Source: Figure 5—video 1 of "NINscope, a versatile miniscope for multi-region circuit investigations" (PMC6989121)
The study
The authors built a light, head-mounted fluorescence microscope with a built-in accelerometer and an LED driver for optogenetics, and tested it in unrestrained mice in several brain regions.

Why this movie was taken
It tests deep-brain imaging combined with behavioural tracking. Neurons of the right dorsal striatum express the calcium sensor GCaMP6f (virus, synapsin promoter; brighter when calcium rises) and are imaged through a 0.6 mm GRIN relay lens plus a GRIN objective. Top: demixed signals of the extracted neurons (magenta), computed by CNMF-E software, not raw fluorescence. Middle: webcam view of the mouse wearing the tethered microscope in an open-field arena (30 by 30 cm floor). Bottom: head accelerometer traces, which appear to scroll; red, green and blue are probably x, y and z, as in another figure of the paper. Acquired at 30 Hz, shown at 1x speed. No printed clock or scale bar. No optogenetic stimulation is mentioned for this movie.

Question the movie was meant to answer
Is the activity of dorsal striatal neurons related to the animal's movements, and if so, to which ones?

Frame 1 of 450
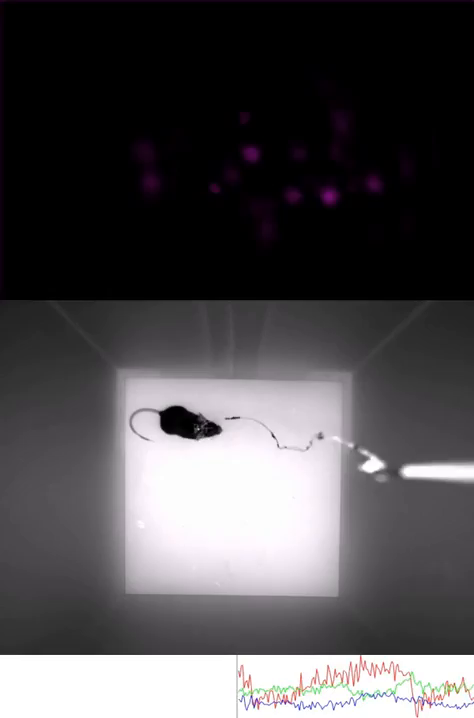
The system is the right dorsal striatum of a freely moving mouse, the input hub of the basal ganglia. In rodents, most striatal neurons are GABAergic spiny projection neurons, usually silent until convergent glutamate from cortex and thalamus drives them to fire, with dopamine tuning their response. Direct- and indirect-pathway cells are often co-active around movement, and unilateral striatal activity tends to relate to turning toward the opposite side, here leftward. The synapsin promoter does not separate these cell types or exclude interneurons. GCaMP6f reports calcium entering as cells spike; it rises quickly but decays over hundreds of milliseconds, so a glowing cell may have fired slightly earlier. The experiment asks whether these transients align with particular head or body movements.

At this moment activity is sparse and graded: about a dozen neurons carry signal, only a few strongly, scattered among weaker ones rather than forming one active cluster. Some of the weaker signals may be decaying transients. The mouse stands on all fours near a wall, body extended and head roughly in line with its trunk, so no sharp turn is evident. One frame cannot show whether it is walking or paused. The accelerometer trace fills only one side of the central line, so if that line marks the present, the fluctuations lie ahead.

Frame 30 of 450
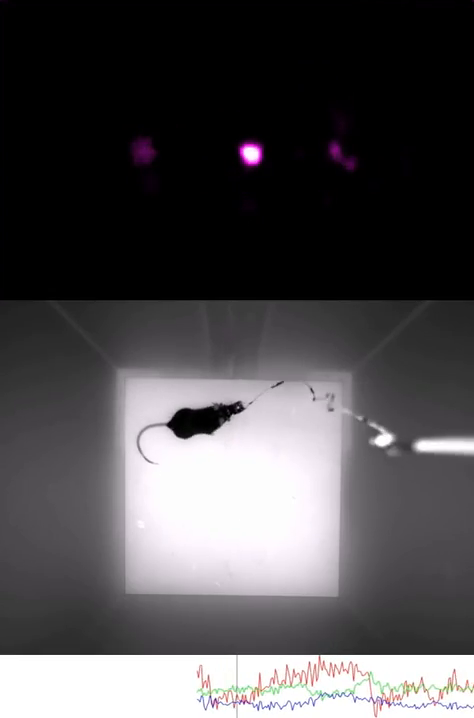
A small group of striatal neurons fires as the mouse begins to reorient to its left. Over the first third of a second the earlier signals fade almost everywhere without new activity, which supports reading many of them as decaying transients. Two neurons then brighten at about half a second. Within the next few frames a central neuron becomes by far the strongest, with a lateral cell and a close neighbour of one early responder joining. The mouse stretches its head forward as these signals rise, then swings its head and forebody leftward while most of them dim; the central cell stays bright.

This order fits activity around turn initiation, toward the side opposite the imaged striatum, probably driven by converging cortical and thalamic input. Forward stretching or arousal could explain it equally well, and one turn cannot decide. The traces scroll past the fixed line, supporting it as the present; accelerometers capture horizontal rotation poorly, so the video is the better evidence for the turn.

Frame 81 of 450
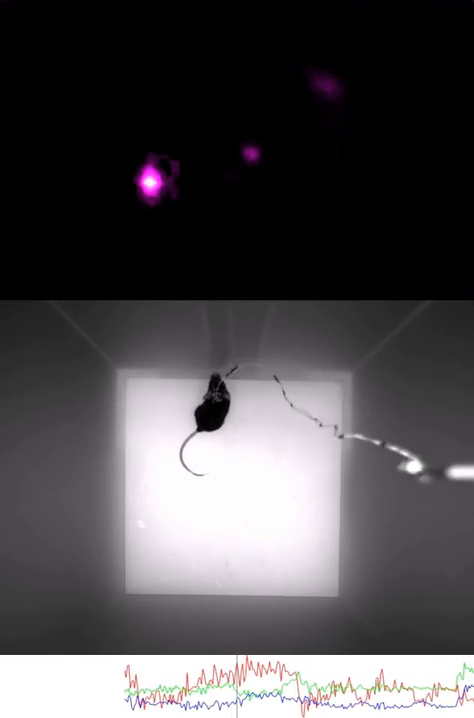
Different striatal neurons fire one after another as the mouse pauses, turns left and reaches the wall. While the animal's heading barely changes, a close neighbour of the central cell and a distant neuron flash and fade. The central cell dims steadily for over a second, suggesting a strong burst followed by calcium clearance rather than sustained firing. Another neuron lights up as the mouse draws its body together, just before the fast leftward swing. The strongest new transient appears only once the animal faces the wall.

The larger of the two left turns comes about 1.7 s after the central cell's burst, so that cell can be linked at most to the smaller swing that followed it directly; the later, pre-turn neuron is a better candidate for this turn. The last cell may relate to ending the turn or to raising the head: the body looks foreshortened and one accelerometer axis stays elevated, consistent with changed head tilt against gravity, possibly a rear. Single transients cannot separate these from sensory input at the wall.

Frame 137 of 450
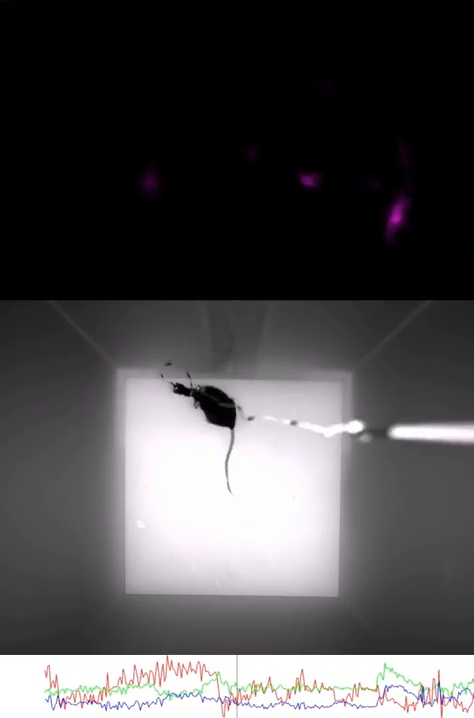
The mouse rears against the wall while a relay of brief striatal transients continues, then drops and swings left as two other neurons fire in turn. Its body foreshortens, with the snout up to about 4 cm past the floor edge, for about a second while one accelerometer axis is high, which supports the rear I suspected; the axis falls sharply around the descent, as expected when the head tilts back relative to gravity.

The neuron that peaked at the wall only dims during this posture, so its burst probably accompanied the approach or the start of rearing rather than holding it. As the forebody leans rightward, one cell flickers weakly; then, with the mouse upright, a strong transient appears and fades, followed by a weaker neighbour. Of the final pair, the first lights while the mouse is still upright but already tipping left, and the second about 0.13 s later as the head sweeps left and the forebody drops. They fit contraversive turning, but descent overlaps it. The webcam already shows the movement when each cell lights, so nothing here suggests that their firing led it.

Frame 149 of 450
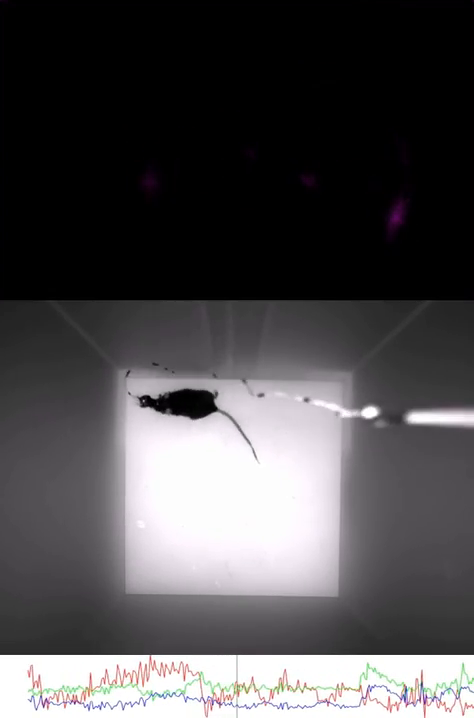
The striatal neurons that lit up around the descent and turn go quiet while the mouse keeps moving. Over 0.4 s every visible transient fades and no new cell brightens. The animal is back on all fours, rotates further left until its body lies along the wall, and walks about 4 cm toward the corner. The accelerometer axis that was high during the rear stays low, consistent with a level head.

The smooth fading fits GCaMP6f releasing calcium after a brief burst, with little further firing in these cells. The pair's activity therefore probably belongs to the descent or the start of the leftward swing, and sustained locomotion becomes a weaker explanation. In other recordings, many projection neurons fire mainly at the start of an action or at switches between actions, which this resembles. Other cells, unlabelled or outside the field, could still be driving the walk, and weak firing could be hidden under the decay.

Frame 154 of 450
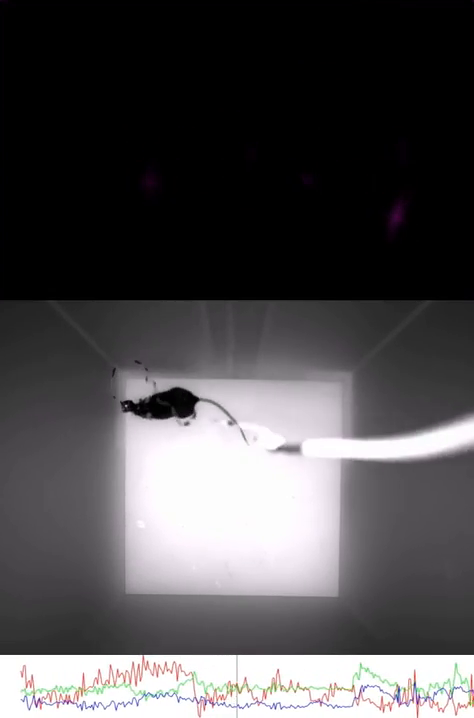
The same striatal neurons keep falling silent as the mouse walks the last 2 to 3 cm into the corner. Over 0.17 s the remaining transients dim slightly further, the brightest one most slowly, and no new cell lights up. The head and rump advance by about the same distance, so the whole body is moving at roughly 15 cm/s. A hind foot showing beside the trunk at the end fits a step, and the heading hardly changes.

This extends the earlier pattern: steady walking alone adds no visible calcium transient in these cells, as expected if their bursts mark an action's start or a switch. The interval is short compared with the decay of GCaMP6f, so it adds only modest support. The overhead tether support also swings in over the arena and draws no visible response. With the snout now at the side wall, the mouse must soon stop, turn or rear, a better test of the transition idea.

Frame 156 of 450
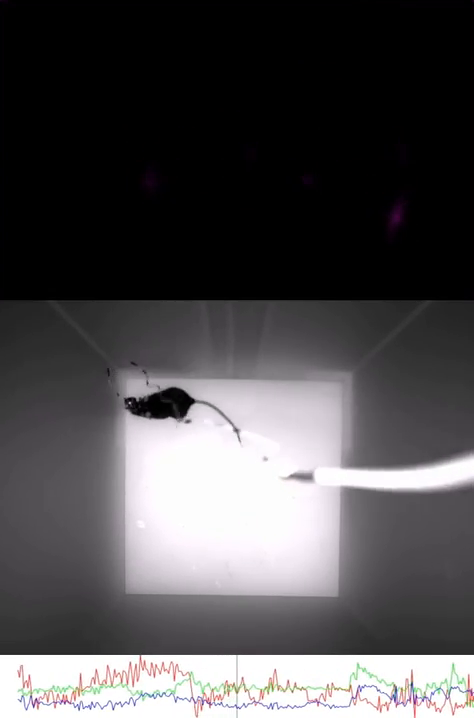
The mouse begins to brake at the side wall, and the imaged striatal neurons have not responded so far. Over about 0.07 s its head stops advancing and draws back slightly, while the rump still moves forward by a little under 1 cm, so the trunk shortens as the hindquarters catch up. The heading barely changes. This shortening could be a simple stop, a gathering of the body before a turn, or the first phase of a rear.

The remaining GCaMP6f transients continue to dim slightly, the brightest still most slowly, and no new cell lights up. This does not yet count against the idea that these neurons burst at switches between actions: GCaMP6f needs tens of milliseconds to brighten after spikes, so firing triggered by the stop might not show yet. It does suggest that none of the visible cells fired strongly well ahead of the braking. The next few hundred milliseconds are the informative ones.

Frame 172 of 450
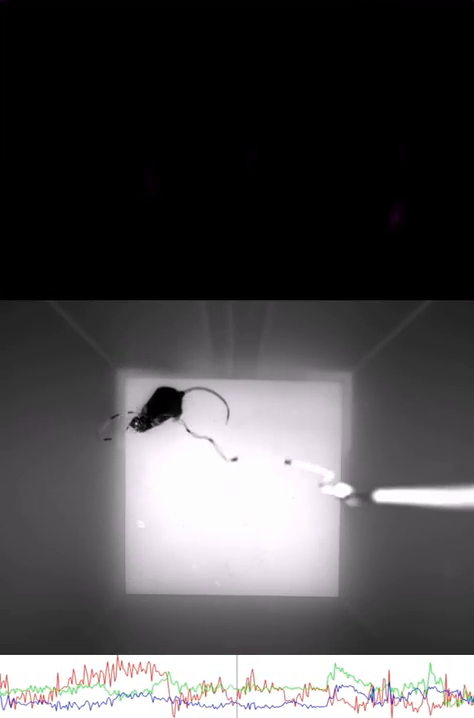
The mouse stops at the side wall and turns left by roughly 30°, yet none of the imaged striatal neurons visibly switches on. The turn starts gently within about 0.2 s of braking, is fastest over the next 0.2 s, and then slows. The head swings away from the wall with little net advance while the trunk pivots behind it. The animal stays low on the floor, so the earlier shortening probably gathered the body for a turn, not a rear.

Meanwhile the remaining transients fade almost to darkness, the brightest last, as expected from GCaMP6f decay without renewed firing. About a quarter of a second passes after the turn becomes clear, enough for a strong burst to show. This test therefore weakens the idea that these cells fire at every action switch or every contraversive turn. They may instead prefer larger or faster swings, or particular sequences such as rearing and descent. Other striatal cells could drive this turn, and weak firing might not be visible here.

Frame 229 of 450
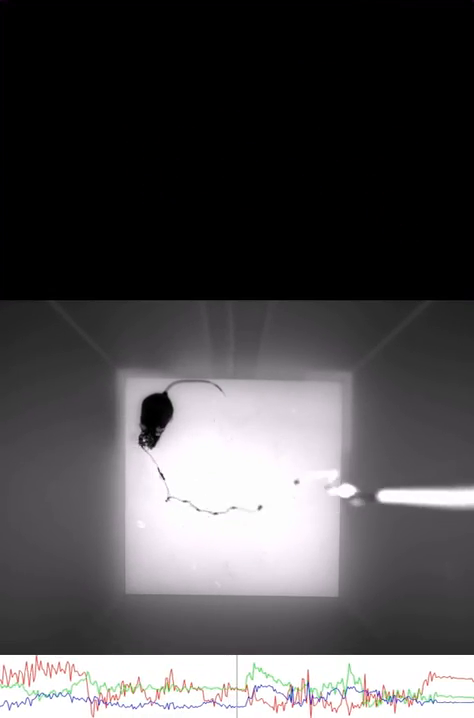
The imaged striatal neurons fall silent as the mouse completes its left turn and pauses along the side wall. The mouse rotates roughly another 35° in the first second, mostly early on, and then its hindquarters stay planted. Over the last 0.9 s it only stretches its head forward about 1 cm and draws it back, a small movement that could be sniffing or scanning.

The last transients decay smoothly into darkness within about a second, and no cell visibly switches on during the turn, the stop or the head stretch. The whole turn now approaches 70°, so turn size alone is a weaker explanation for the earlier bursts; speed, or the rear-and-descent sequence, remains possible.

The silence fits projection neurons resting without enough converging excitation, although isolated spikes may escape GCaMP6f and the extraction. Two accelerometer axes step upward about 0.2 s ahead of the present line, so an imminent change of head posture will test whether these cells respond.

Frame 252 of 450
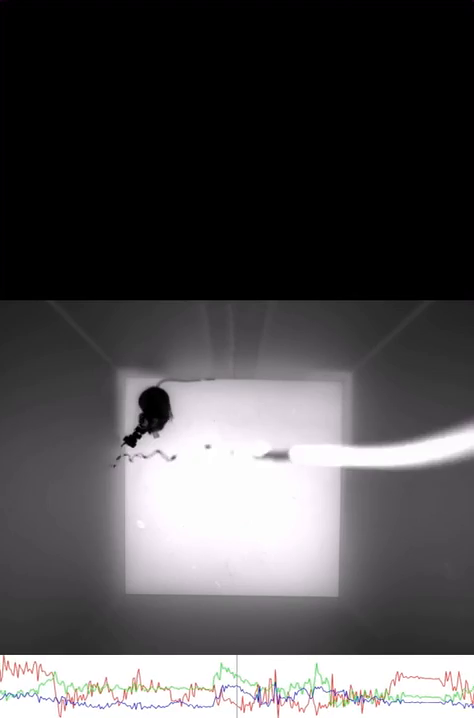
The mouse swings its head to the right and reaches toward the side wall, while the imaged striatal neurons stay silent. It holds nearly still for about 0.4 s. Then its head moves toward the wall, fastest in the last quarter second, and the microscope crosses the floor edge while the body keeps its length. The accelerometer axis that was high during the rear now falls, and two other axes have stepped up, so the head is probably stretched forward and low rather than raised.

The step reaches the present line about 0.3 s before the swing is obvious. Across the movie so far, movements appear in the webcam a similar quarter of a second after they appear in the traces, so the video probably runs late rather than the head tilting first.

No transient appears, although a strong burst at the start should have had time to brighten GCaMP6f. A fast head reach therefore seems insufficient to engage these cells. This swing is toward the imaged side, so it says little about contraversive preference. Weak firing could be missed.

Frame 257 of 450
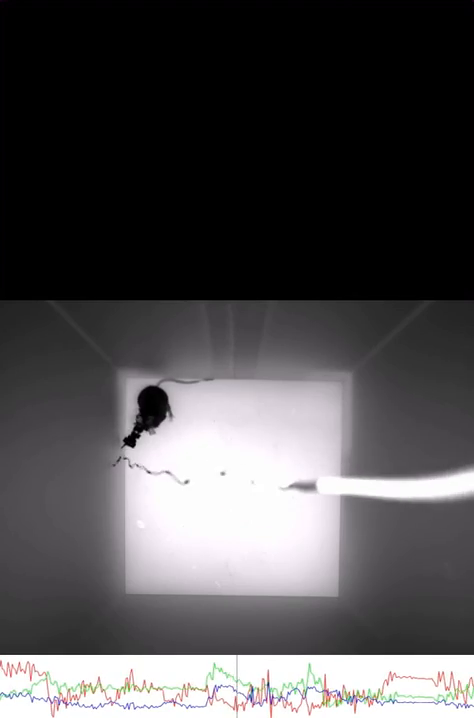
The imaged striatal neurons stay silent as the mouse ends its rightward head swing and holds its new posture at the side wall. Over 0.17 s the head stays at the floor edge, moving only a few millimetres, and the trunk keeps its length and width, so the animal is neither gathering itself nor rising. One accelerometer axis is easing down from its recent peak while another stays raised; the axis that was high during the rear remains low. This fits a held forward reach with a slowly adjusting head tilt.

The fast part of the swing is now far enough back for GCaMP6f to have reported a strong burst, so the missing transients modestly strengthen the view that this movement did not recruit these cells, at its start or its end. The tether support swings markedly again without a visible response. Stronger accelerometer fluctuations lie a few tenths of a second ahead, so more vigorous head movement should soon provide a better test.

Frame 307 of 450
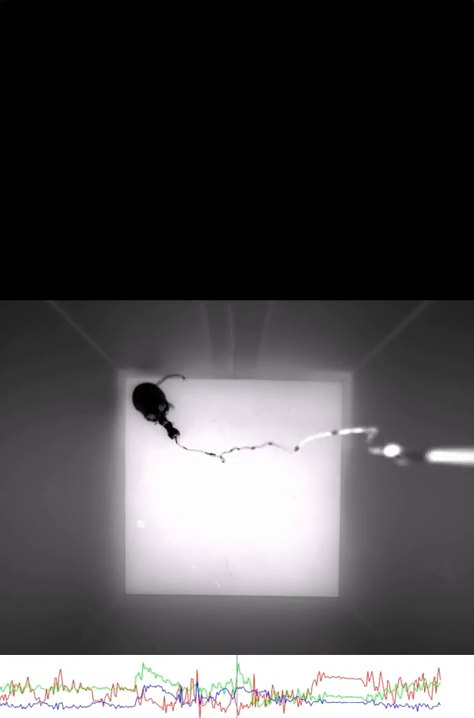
The imaged striatal neurons stay silent while the mouse leaves the side wall and makes another leftward turn, opposite the recorded hemisphere. It holds its head at the wall for about 0.3 s, then draws it back over the floor and rotates left by roughly 65° in all. More than half of that rotation falls in the last half second, as the hindquarters shift toward the corner and the trunk pivots. No rear develops, so the animal was probably investigating the wall.

The stronger accelerometer fluctuations pass the present line without any visible transient, so vigorous head movement alone does not engage these cells. No new transient has begun for nearly 6 s, through walking, stopping, two left turns and a wall reach. This argues against cells that respond at every contraversive turn. It does not exclude a preference: in other recordings from freely moving mice, striatal neurons favour contralateral turns overall, yet each responds unreliably from one event to the next (PMC11057506). The tether is also drawn straighter late in the turn, so some rotation may be externally assisted.

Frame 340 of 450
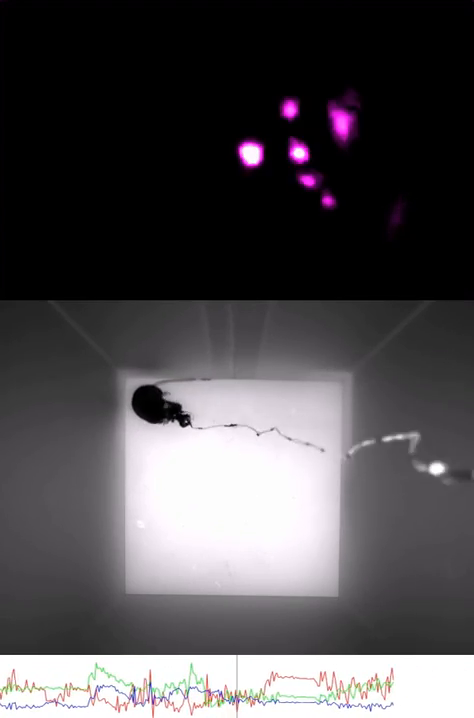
The striatal neurons break a long silence, first with one cell and then with a group. A lateral neuron brightens within 0.1 s of the previous moment, as the mouse continues its leftward turn; it is the same cell that lit when the mouse swung left out of its rear. Its signal then decays for almost a second, while the head reaches its leftmost heading, swings back right by roughly 40° and settles. That suggests one brief burst near the leftward swing, and two such pairings make a contraversive link plausible for this cell, although other left turns left it dark.

Six other neurons then light up in quick succession, one or two at a time over about 0.1 s. They include the central cell that burst before the first leftward swing and one of the pair active at the descent. Such near-synchrony, unlike the earlier relays, probably reflects shared cortical or thalamic input, perhaps with arousal. The mouse is still hunched in the corner and makes only a small leftward head movement, so movement size does not predict recruitment. One accelerometer axis rises about 0.6 s ahead, so the group could precede a posture change. The tether pulls straight during the rightward return, making that movement possibly passive and tether-related sensory input a rival explanation.

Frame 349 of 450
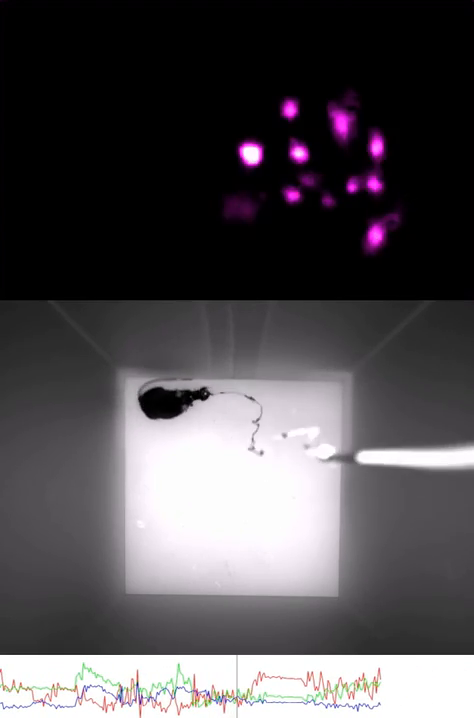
The recorded striatal neurons are recruited in successive steps as the mouse swings left and stretches out of its hunch. Two cells join the first six almost at once, a third, beside the fading lateral cell, about 0.07 s after the previous moment, a faint one at about 0.15 s, and two more by 0.3 s, one of them a cell that had fired alone during the rear. Most of the first group stays lit, though several members dim. This is a staggered ensemble, with persisting calcium signal making the overlap look greater than the firing.

The first cells lit 0.1 to 0.2 s before the head visibly turned. That lead is no longer than the quarter-second by which the webcam trails the head traces, so firing may have coincided with the movement rather than preceded it. The head then sweeps roughly 35–40° left and travels about 5 cm, while the rump moves much less. This fits recruitment around the start of a contraversive, body-extending movement, probably through converging cortical and thalamic input. The tether slackens, so pulling is an unlikely cause of this turn. Earlier turns without responses still argue against a simple turn code; arousal or preparation for the posture change now about 0.4 s ahead could contribute.

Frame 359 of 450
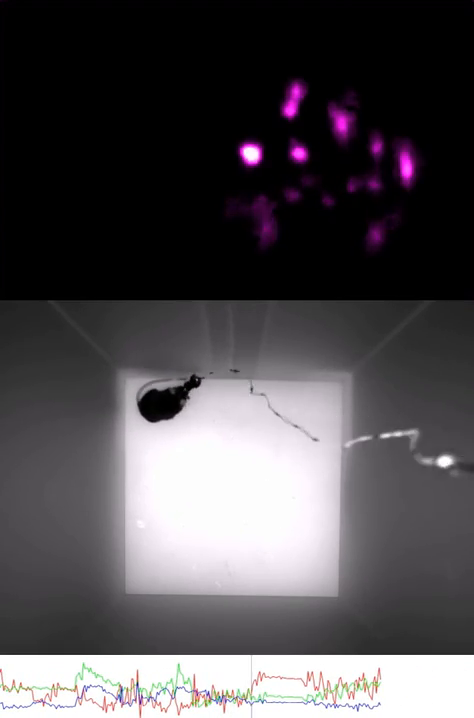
The striatal ensemble changes its membership as the mouse pauses, then swings its head left toward the wall. A close neighbour of an already active cell lights up within about 0.07 s, and another beside the recently recruited faint cell by 0.1 s, while the mouse's head and rump barely move. A third, next to cells at the lateral side of the group, appears only at the end, as the head turns about 20° and moves roughly 2 cm. Most of the earlier group dims without visible renewed firing, but the brightest cell stays strong.

The hindquarters stay planted, the head reaches the floor edge, and the accelerometer axis that was high during the rear begins to step up, so the head is about to pitch upward, perhaps into a rear. The first two cells light 0.1 to 0.2 s before the visible swing, which is within the webcam's delay, so they could accompany its start rather than prepare it. The head moves away from the tether support, so pulling is an unlikely cause. Whether these cells relate to raising the head, leftward turning or arousal remains open, since the earlier reach to the side wall drew no response.

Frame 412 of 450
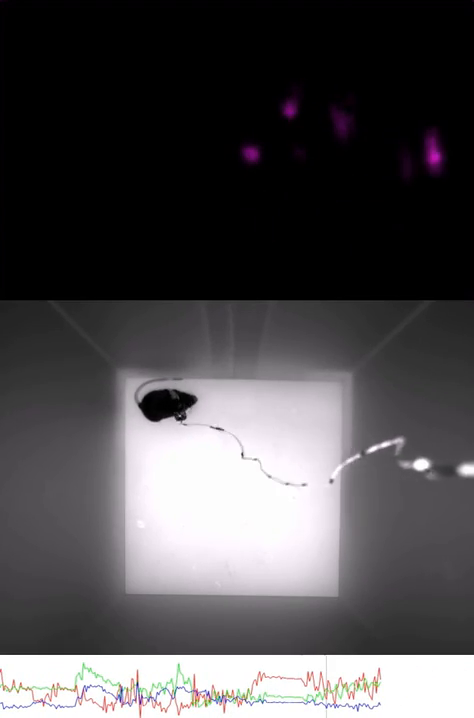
The striatal ensemble goes quiet while the mouse holds a new posture at the wall, then a single neuron fires as that posture breaks. Most cells lose their signal within about 0.6 s and the brightest more slowly, with no strong renewed firing. The snout rests at the foot of the wall, the microscope is tipped back and to the right, and one accelerometer axis stays high and almost flat for about 1 s. The head is therefore raised and very still. A full rear looks unlikely: the body is longer than in the first rear and the snout stays at the floor edge instead of passing it by about 4 cm. Raised heads and rears are easily confused from above (PMC10435545). The bursts accompanied the movement into this posture, not its maintenance.

The accelerometer then becomes irregular, and about 0.3 s later a neighbour of the fading lateral cell lights up. In the webcam, which runs about a quarter-second late, the snout is just starting to swing right along the wall as the head rolls rightward. This response accompanies an ipsiversive movement, so contraversive turning cannot explain every burst; a posture switch fits better. If calcium and head traces share a clock, the cell fired after the head began to move, so sensory feedback is as likely as a command.

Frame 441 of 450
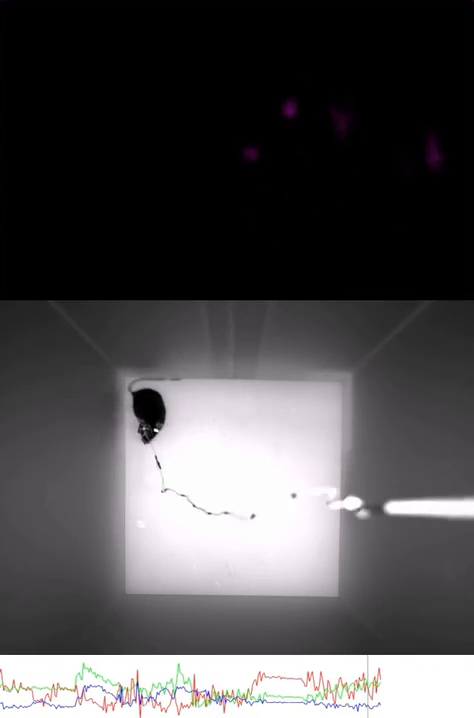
The imaged striatal neurons fall back toward silence as the mouse turns right, toward the recorded hemisphere, by roughly 85° over about 1 s. It pivots around hindquarters that stay near the corner. The head swings quickly for the first third of a second, slows, then swings again until it points along the side wall.

The neuron that fired as the still posture broke up fades throughout, as do the cells left from the earlier ensemble. This fits GCaMP6f decay without strong renewed firing. The lone burst therefore preceded most of the turn and may belong to leaving the wall or starting the swing.

A large ipsiversive turn recruiting no new cell is compatible with a contraversive bias, but several left turns were silent too. Across the movie, brief bursts cluster around some posture changes and movement starts, not movement amount or direction alone. With so few events, this remains an association, and other striatal cells probably contributed unseen.

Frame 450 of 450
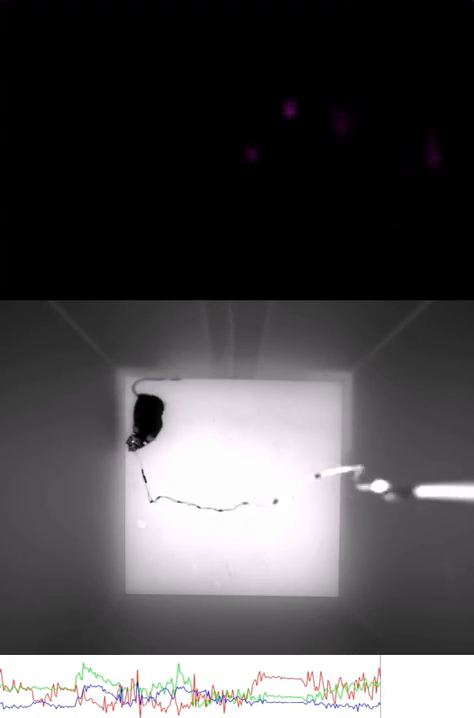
The movie ends with the recorded striatal neurons still falling silent while the mouse extends its rightward turn. Over 0.3 s the mouse first edges its head forward, then swings it about 20° right and 2 cm closer to the side wall as its hindquarters stay nearly planted. The four visible transients dim slightly and no other cell lights up, as expected from GCaMP6f decay. The head moves away from the tether support, so cable pull is an unlikely cause. The swing comes so late that a burst at its onset might not yet show, and it adds little to the case for a contraversive bias.

The present line reaches the end of the accelerometer record with the last frame, so it marks the current moment of the traces. The webcam is not exactly matched to it: over the whole movie, movements appear on video about 0.27 s after they appear in the traces, which leaves the order of firing and movement unresolved at that scale. Overall, bursts accompany some posture changes and movement starts, while similar movements pass without a response. This shows selective association, not which movement variable these neurons encode or whether they drive it.

